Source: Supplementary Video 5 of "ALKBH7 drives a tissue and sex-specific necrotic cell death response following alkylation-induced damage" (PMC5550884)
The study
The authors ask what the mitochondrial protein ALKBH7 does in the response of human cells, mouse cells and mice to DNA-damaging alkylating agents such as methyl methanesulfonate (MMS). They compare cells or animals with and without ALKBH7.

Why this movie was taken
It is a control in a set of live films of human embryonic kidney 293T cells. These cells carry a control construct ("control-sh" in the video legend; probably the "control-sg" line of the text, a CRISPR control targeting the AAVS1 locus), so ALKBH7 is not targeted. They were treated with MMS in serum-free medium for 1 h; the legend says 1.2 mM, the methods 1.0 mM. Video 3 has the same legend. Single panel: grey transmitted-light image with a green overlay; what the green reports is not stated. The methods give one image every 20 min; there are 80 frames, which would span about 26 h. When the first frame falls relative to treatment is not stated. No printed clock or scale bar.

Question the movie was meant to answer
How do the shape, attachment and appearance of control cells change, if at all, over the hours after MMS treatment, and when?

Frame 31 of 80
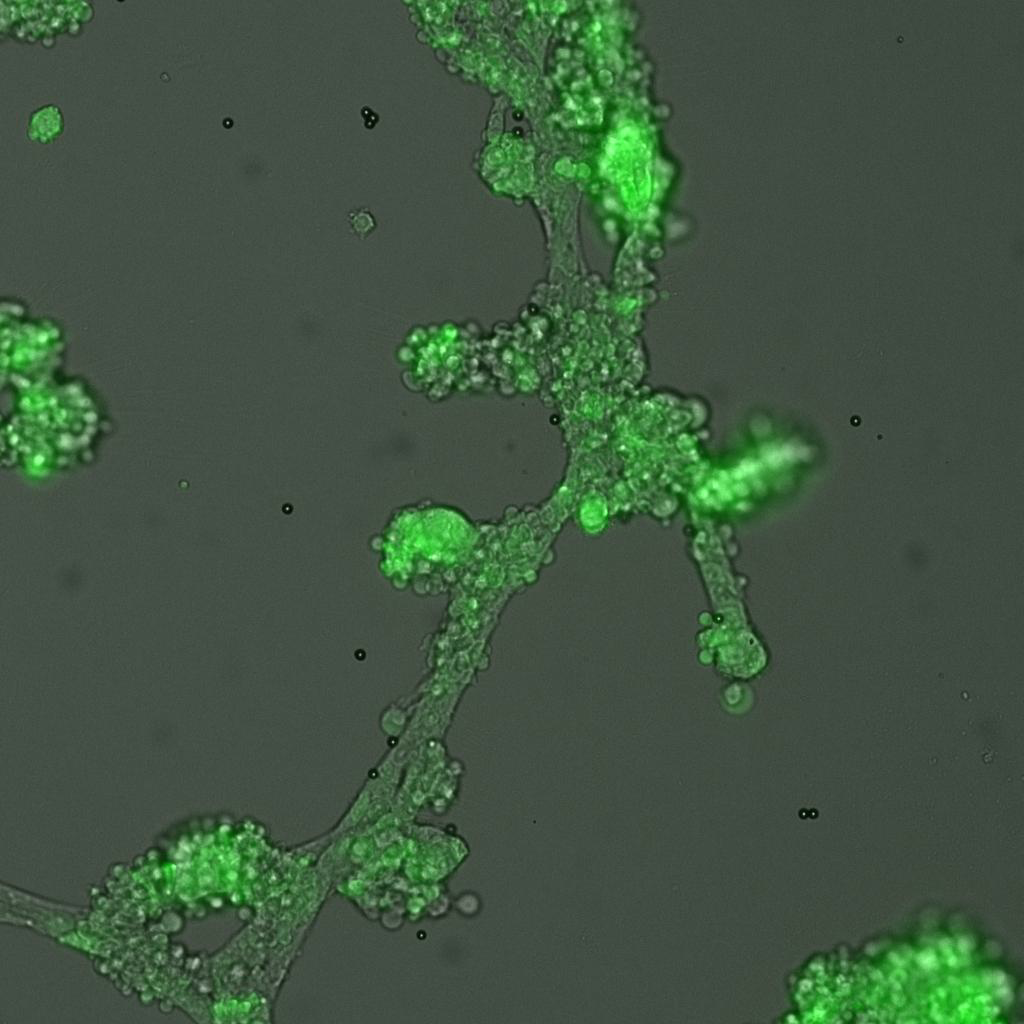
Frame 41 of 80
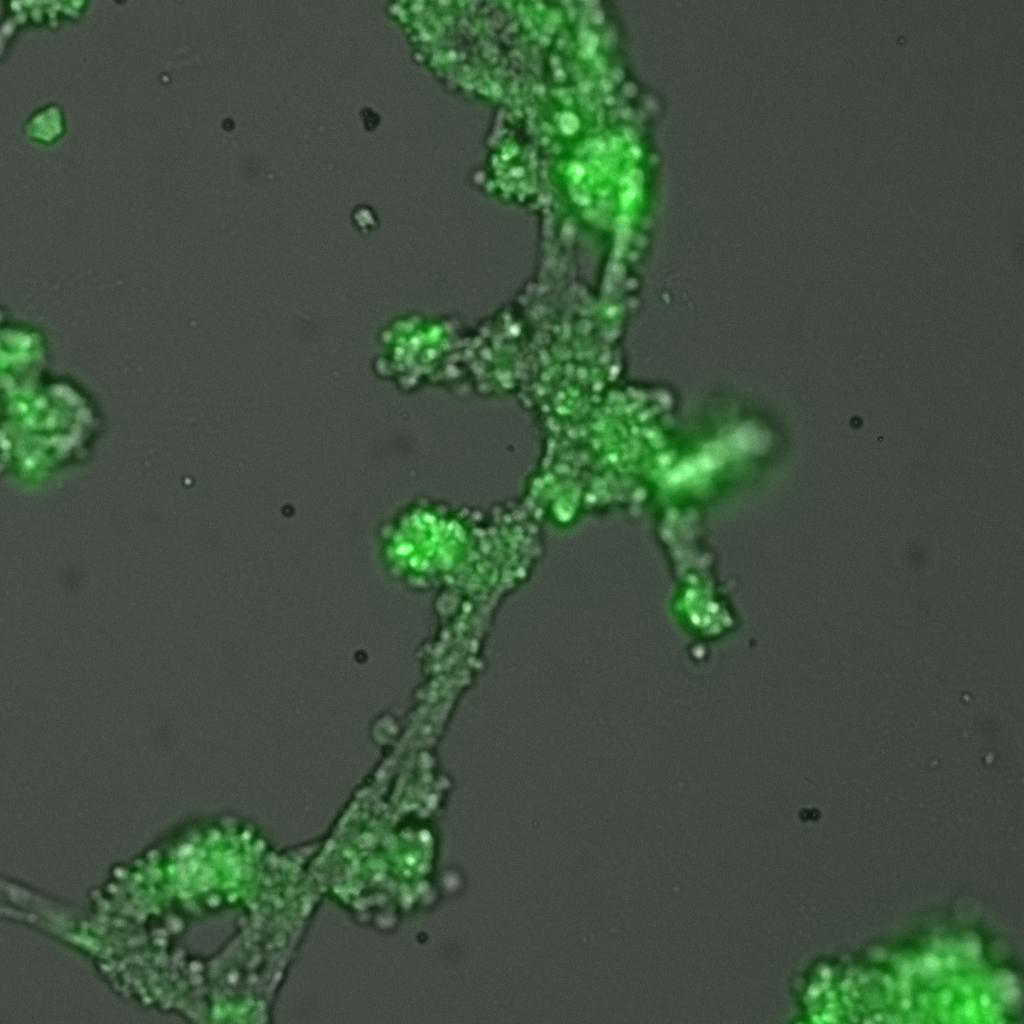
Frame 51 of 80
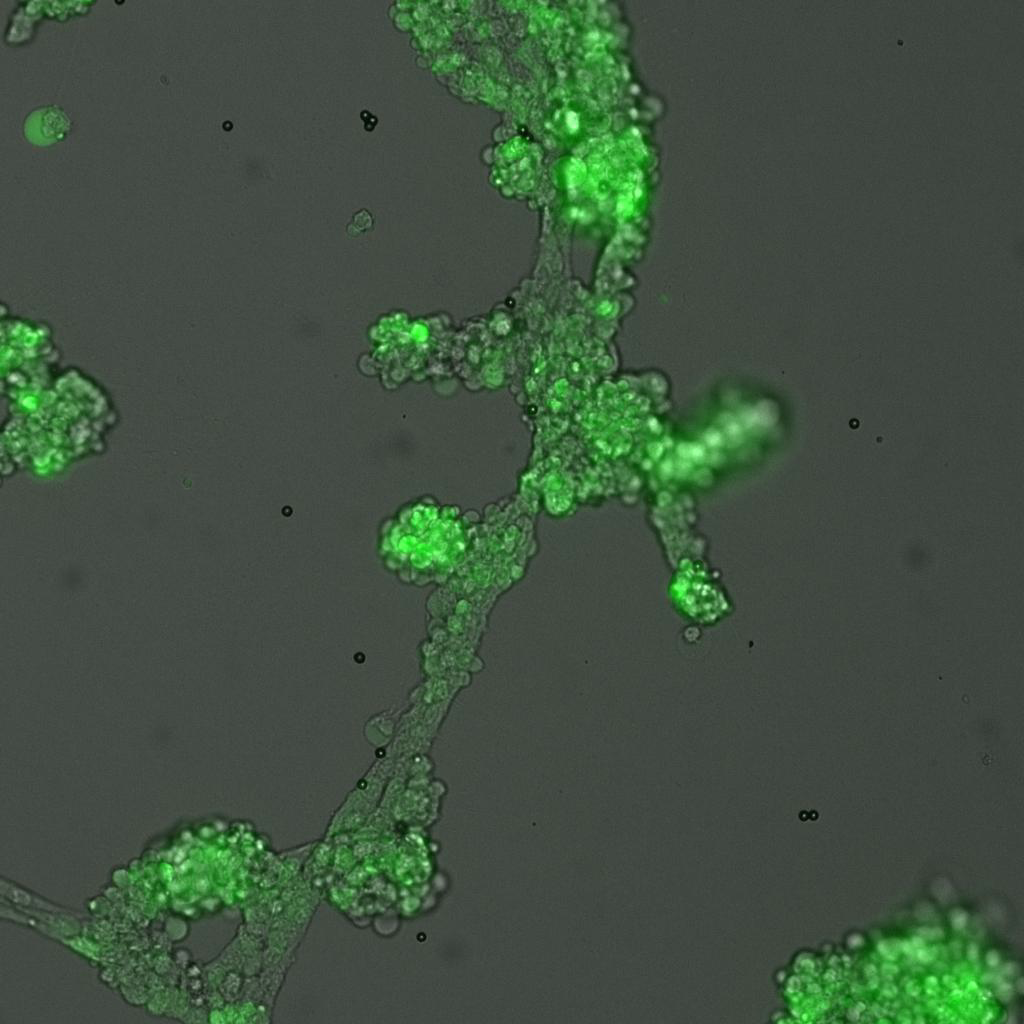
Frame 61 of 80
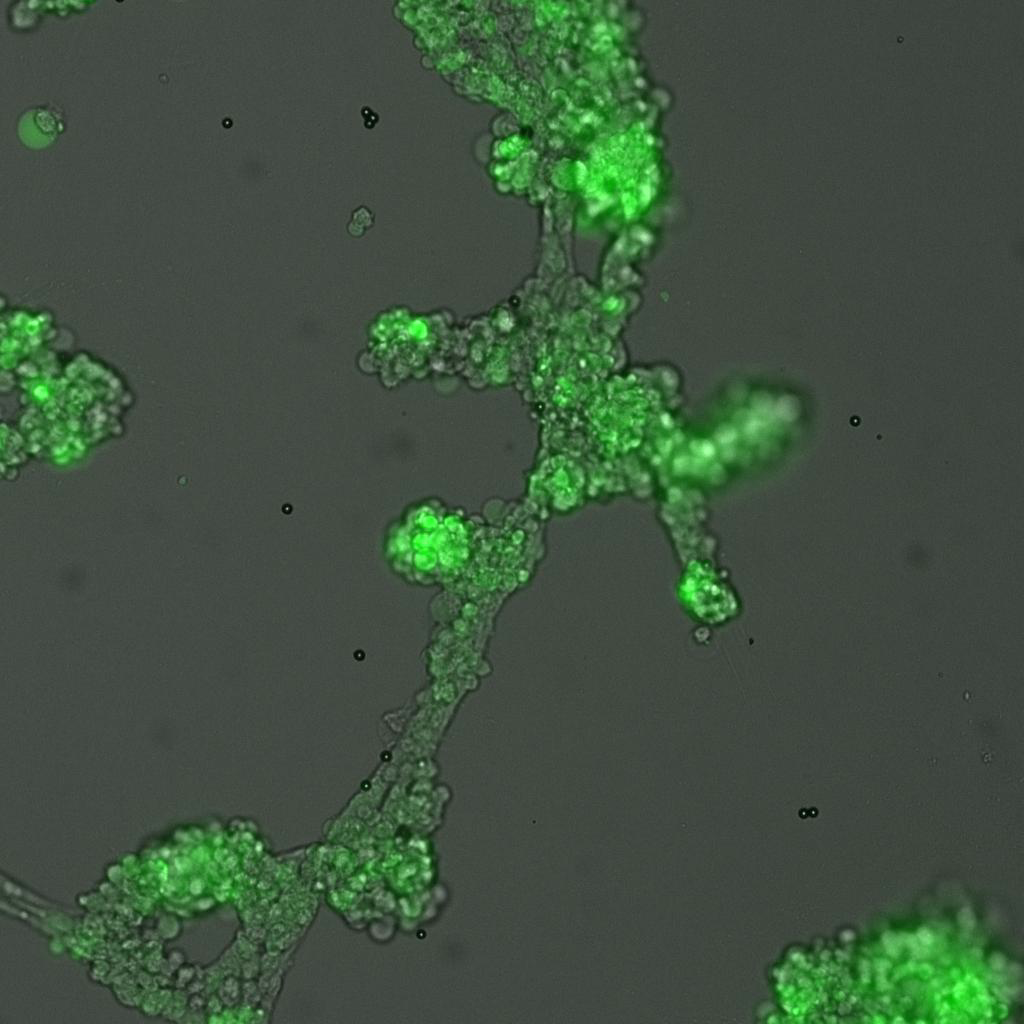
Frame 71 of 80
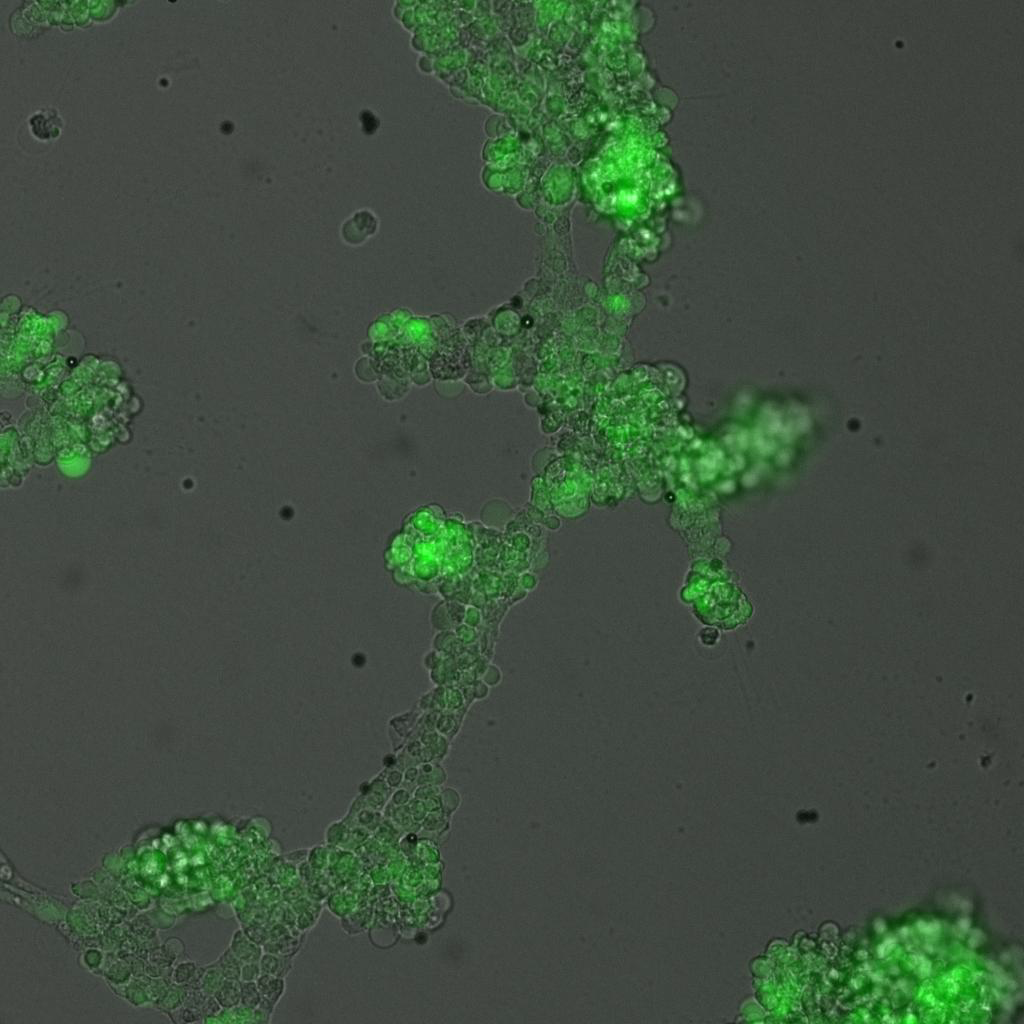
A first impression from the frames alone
Dying cells split into a granular core and one smooth fluorescent balloon. Seen: the satellite (about frames 28-41) and the isolated cell (about frames 46-66) each carry one smooth signal-filled balloon beside a granular body, then lose the signal while the core stays. The earlier notes describe the same course in the second isolated body. Established: blebs without cortical support can fill with cytosol and swell in necrosis. Inference: organelles stay in a collapsed or cross-linked core while soluble cytosol moves out. The repeated form suggests a defined terminal step.

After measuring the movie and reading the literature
Dying cells balloon, then lose their green
In films of human cells treated with an alkylating agent, 5 of 9 small bodies followed formed a smooth green balloon beside a grainy core and then lost the green while the core stayed; in 3 of those 5 a faint empty outline of the balloon could still be seen.

The films cannot test the mechanism: they hold no impermeant dye, organelle marker, membrane marker or osmotic test. What they show is a sequence of shape and signal.

In Video 5, 3 of 3 small bodies lying clear of the main cell mass form one smooth green balloon with a granular core, then lose the green while the core stays. The first reader was right about this, with timing corrected: the satellite balloons by frame 16-20 and goes dark over frames 37-40; the left cell goes dark by frame 65 and the second isolated body at 74. 

In the left cell, the only one where the sum could be tested, green is roughly constant while the balloon forms. It then falls from 65k to 35k over frames 57-64 and to 1.3k at frame 65. Neighbouring regions dipped around frames 63-65 but recovered, so part of the slow decline may be focus or exposure; the lasting loss is not. A net gain in volume is not shown for this cell, whose early spread area was larger.

A faint outline stays after the loss in the left cell and the satellite, with most usable ring fits near 17-20 px; two left-cell fits gave 14-16 px, some satellite fits locked onto the core, and the second isolated body could not be fitted.

Across the MMS-treated control films, 5 of 9 bodies picked by eye completed the course, and an outline was clear in 3 of these 5. Video 2 gave 1 of 2 and Video 3 gave 1 of 4. Two mock-treated bodies did not balloon. One ALKBH7-targeted cell ballooned without losing green by the end, so the form cannot be tied to ALKBH7. Video 6 supplied no body to judge.

The best explanation is an ordinary terminal necrotic bleb that fills with soluble cytosol and then becomes leaky. Growth from the body and loss from single bodies are seen; soluble reporter, osmotic drive and membrane lesion are inferred. Organelles held in a cross-linked core are not shown, since the core too is almost free of green afterwards.

The paper uses the films as evidence of necrosis and plots propidium iodide viability in Figure 1d; the matched text and legends do not describe the balloon. The nearest opened paper shows swelling-linked, NINJ1-dependent permeabilisation after MNNG in mouse fibroblasts. What is left is a clear single-cell view of a known kind of death. An impermeant DNA dye and a membrane marker, with and without PEG4000 or NINJ1, would test it.

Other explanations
Alternatives to membrane permeabilisation of an attached bleb: 
(a) Bursting with collapse of the bleb, about 8%: against it, round outline in 3 of 5; for it, no outline was established in the other 2. A small tear that keeps the shape is part of the best explanation. 
(b) Fading or quenching of the reporter in a still closed balloon, about 7%: transmitted-light contrast appears to fall at the same time, judged by eye and not measured. 
(c) Neighbouring cell or loose vesicle touching the core, about 3%: growth from the body is seen in body 1 and in Video 3; the satellite's origin precedes the film. 
(d) Focus, bleaching or scaling, about 2%: attached regions dipped at f63-65 but recovered, and rose at f73-77 across body 3's loss. For the satellite's loss, neighbours were checked by eye only. 
Separate question, the death route: primary necrosis or secondary necrosis after an apoptosis-like phase cannot be told apart here. The paper's caspase-inhibitor test in Figure 1g used MNNG in MEFs.

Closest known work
Nearest opened: PMC10657445 (passages). In MEFs the alkylating agent MNNG causes parthanatos with NINJ1-dependent membrane permeabilisation and protein release; PEG4000 but not PEG400 delays it; cell swelling induces NINJ1 oligomerisation. Same: alkylation, then swelling and leak. Differs: cell type, agent, and dye-entry and LDH readouts. Left as new: single-cell views in MMS-treated 293T cells of green filling one balloon, then leaving, with an outline remaining in 3 of 5. 
PMC12697764 (passages opened): blebbing and secondary necrosis after caspase activation; different trigger. 
Listings only, not opened: PMC10987646 and PMC12401683 (NINJ1 in ferroptosis and apoptotic bodies), PMC7442491 (ALKBH7 and necrosis), PMC8293990 (pyroptotic swelling), PMC8299559 (necrotic volume increase). Classical terminal blebs of dying hepatocytes are recalled from memory, not retrieved.

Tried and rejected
Texture-based separation of core and balloon green was inconsistent because of chroma compression and focus. Automatic search for non-green textured bodies returned mostly beads, and its printout was cut before Video 6, so it is not used as a negative. Ring fitting failed for body 3 and for several satellite frames. Video 2 body near (515,335): nearly green-free, no balloon. Video 3 sphere near (490,260): no loss while in the crop. A claim of fully abrupt loss in body 1 was dropped, because green falls from f57 on.

